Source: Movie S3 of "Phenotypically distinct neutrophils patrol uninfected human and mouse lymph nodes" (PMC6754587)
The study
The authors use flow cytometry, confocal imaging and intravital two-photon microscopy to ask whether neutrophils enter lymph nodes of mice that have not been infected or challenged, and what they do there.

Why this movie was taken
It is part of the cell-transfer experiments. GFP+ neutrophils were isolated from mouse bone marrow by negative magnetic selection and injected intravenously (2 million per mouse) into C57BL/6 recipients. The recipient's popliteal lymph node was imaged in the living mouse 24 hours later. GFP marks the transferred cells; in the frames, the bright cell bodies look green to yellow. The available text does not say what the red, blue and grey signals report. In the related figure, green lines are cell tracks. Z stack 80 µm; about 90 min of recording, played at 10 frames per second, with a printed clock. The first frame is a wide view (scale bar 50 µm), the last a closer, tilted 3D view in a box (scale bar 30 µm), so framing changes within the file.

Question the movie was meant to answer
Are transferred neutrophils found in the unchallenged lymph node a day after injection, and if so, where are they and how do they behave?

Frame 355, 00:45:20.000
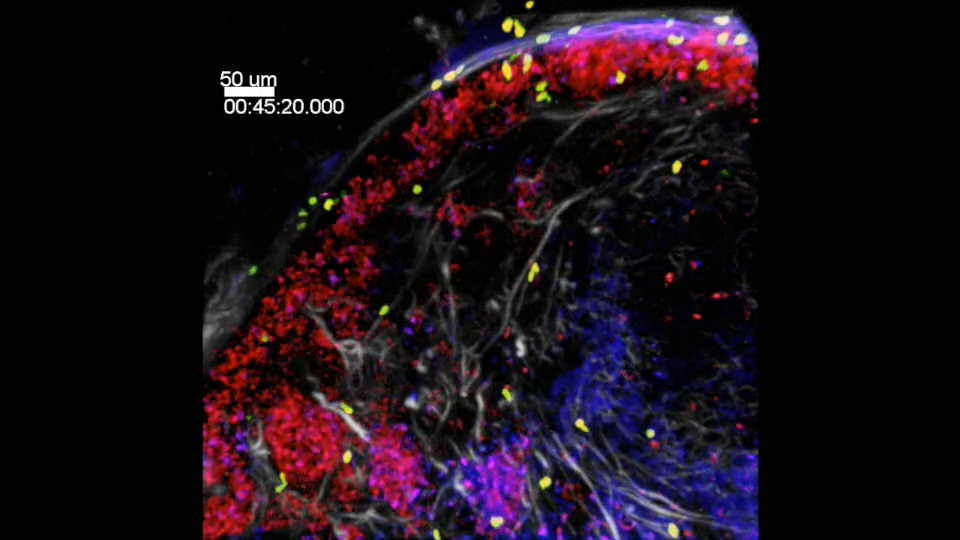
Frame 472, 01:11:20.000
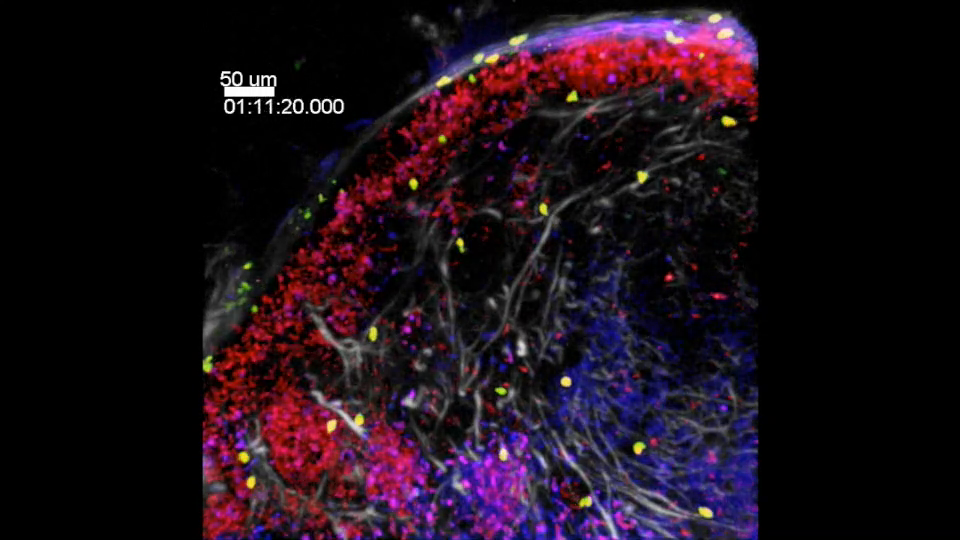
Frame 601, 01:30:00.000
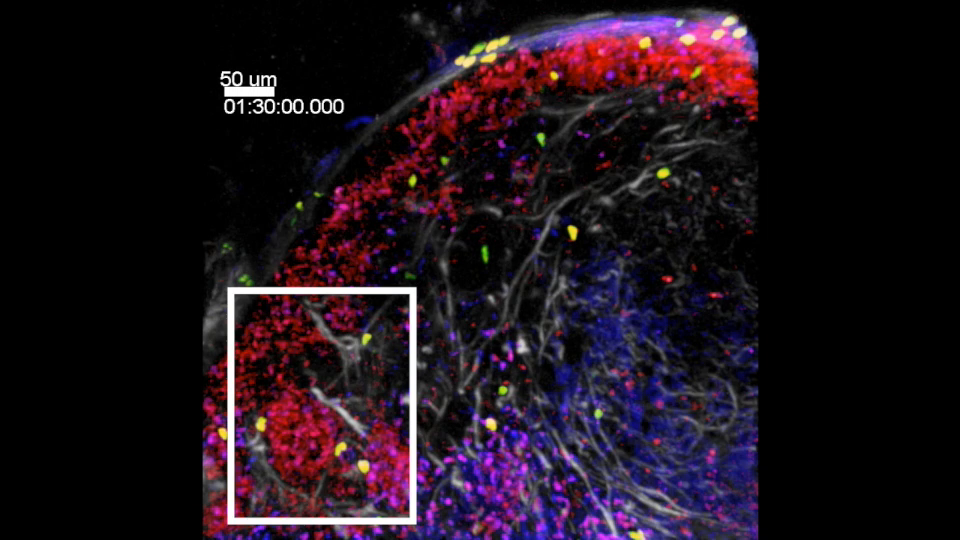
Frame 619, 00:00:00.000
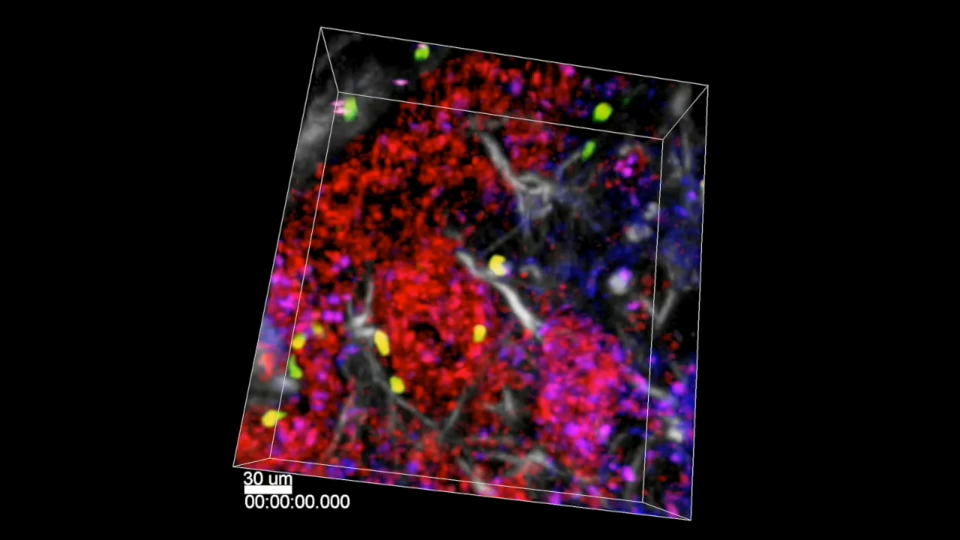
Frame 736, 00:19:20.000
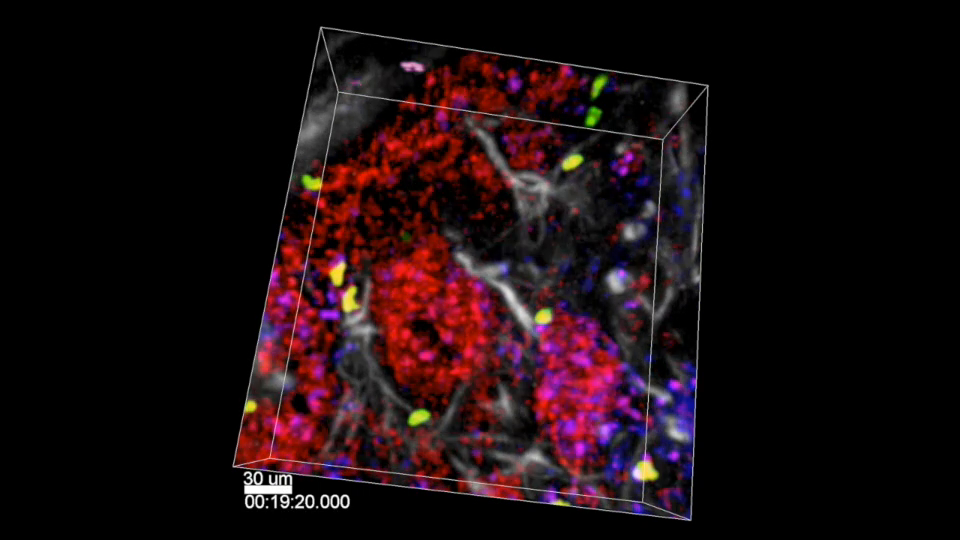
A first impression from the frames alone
The late capsular group forms at a site where neutrophils had repeatedly appeared outside the capsule. Seen: GFP+ cells lie just outside the capsule here from about 16 to 58 min and again at 74-88 min, and by 82-90 min about six pack against the capsule directly beneath. A patch of blue-channel signal (Qtracker in the notes) joins the capsule at the same place in the first frames. Inference: this could be an anatomical portal, such as a capsular vessel or an afferent lymphatic mouth, where neutrophils collect on both sides. That would explain a local group without a strong attractant. No crossing is seen.

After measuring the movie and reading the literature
Neutrophils gather near one lymph node capsule spot
In one mouse lymph node, transferred neutrophils were seen just outside one stretch of the outer wall in two periods and later packed into the wall about 30 micrometres away, but whether they used an opening there, or crossed the wall at all, cannot be told from this flattened movie.

The test that would decide this, a slice perpendicular to the capsule, cannot be run: the movie is a flattened 80 µm stack. I therefore keep the sighting and leave the doorway open.

Seen, in one node: in two periods, 0-61 and about 73-88 minutes, GFP+ cells lie outside the upper capsule, nearly all in one sector. The 5-95% range of 136 repeat detections is x=468-537; small signals also occur near x=630-710. The first period grows from a small body on the edge to four or five cells. Separately, GFP area in the capsule at x470-510 rises from 18 to 284 px between the first and last thirds, while sectors to the right empty.

The geometry needs correcting. The late group is about 30 µm from the median outside position, not directly beneath. The blue flare covers the late group, with early outside cells at its edge. A second accumulation on the left flank, partly fragments, means the site is not unique.

The vessel reading finds no support. The flare is diffuse, almost without LYVE-1 red, and does not follow deep Qtracker over time. No tube or clear collagen gap is visible. This absence is weak, because I had no known opening to test the method on.

On crossing, the evidence conflicts. Three candidate events point outward: a cell on the edge replaced in one step by a tailed cell 9 px outside, a radially stretched body followed by a bright outer-capsule cell, and early bodies joined across the edge. None is resolved in depth, and no inward transfer was seen. Against crossing, one of two late outside bodies appears as a dim dot about 28 px away and brightens in place, as movement through depth would give. The outside cell lost at 61 minutes has no matching change in the capsule, and capsule signal does not fall as the early outside signal rises. The edge moved 13 px, a landmark 8 px, and a collagen sheet came into view.

I prefer perinodal crawling in and out of the imaged depth, with a late group formed mostly by movement along the capsule (about 45%, inference). Outward passage is the main rival (about 30%). Cause, including surgical exposure, is untested.

Movie S4, the only testable one of five opened, has no such group; its single cell reaches the capsule in projection. Fig. 3 and the passages read do not report the finding. The nearest opened paper, PMC8231499, describes clusters in the sinus, not cells outside the capsule.

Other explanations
1. Favoured stretch of capsule crossed outward (about 30%). For: 3 candidate events, none resolved in depth: steps 119-120, cell at (524,34) replaced by a tailed cell at (520,26), 9 px outside; steps 94-99, a green body stretched radially near x 515-530, then a bright cell at (526,38) in the outer capsule, though no intermediate was linked; 0-30 min, outside bodies joined to pale bodies in the capsule. Landmark motion by 30 min is only 2 px. Against: the depth-like appearances and the loss at 61 min listed above; capsule signal does not fall as the early outside signal rises.
2. Anatomical portal, that is a capsular vessel or afferent lymphatic mouth (about 12%). For: cells on both sides, return after a gap of about 12 min, blue patch nearby. Against: no tube or clear collagen gap, almost no LYVE-1 red, flare brightness does not follow deep Qtracker, about 30 µm offset, 0 inward crossings seen. An unlabelled collecting lymphatic cannot be excluded.
3. Focal attractant, microdamage or small swarm, for example from surgical exposure (about 10%). For: late packing; laser damage draws neutrophils in this paper. Against: no damage signal seen; cells come and go. Not tested.
4. Chance run of a few long-lived cells (about 3%, but poorly bounded: only 2 periods, no formal permutation test).

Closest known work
Nearest, opened by keyword: PMC8231499. Neutrophils injected into the afferent lymphatic of mouse popliteal node stay mostly in subcapsular and medullary sinuses and occasionally cluster there (after fMLP in the passage read). Same: popliteal node, two-photon, clustering close to the capsule. Differs: imposed lymph route. Left as new: cells outside the capsule near a later capsular group in an unchallenged node.
PMC6881817 (opened by keyword): after influenza vaccine, motility hotspots and swarms in the subcapsular sinus near macrophages. Same: local gathering beneath the capsule. Differs: vaccinated, inside only in passages read.
PMC4401519 (opened by keyword): S. aureus at inguinal node; swarms at the inner surface of the subcapsular sinus. Differs: infection, inside only in passages read.
Not opened, openings only: PMC4479041, PMC8393351, PMC6456621, PMC9715433 (HEV hot spots for lymphocytes).

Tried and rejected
Lymphatic or blood-vessel mouth: no red, tube or clear collagen gap found; the method was not checked on a known capsular opening, so this absence is weak. Inward transfer of the cell lost at 61 min: no matching capsule step. In-plane drift alone: too small by 30 min (2 px landmark, 3 px edge, against outside cells up to 14 px away by 32 min); axial drift not excluded. Not run: depth reslice (stack not available), formal permutation test (only 2 periods), cell-by-cell linking into the group. The mask merges touching cells, so area is reported. All 40 calls were used before this revision, so nothing further could be opened.

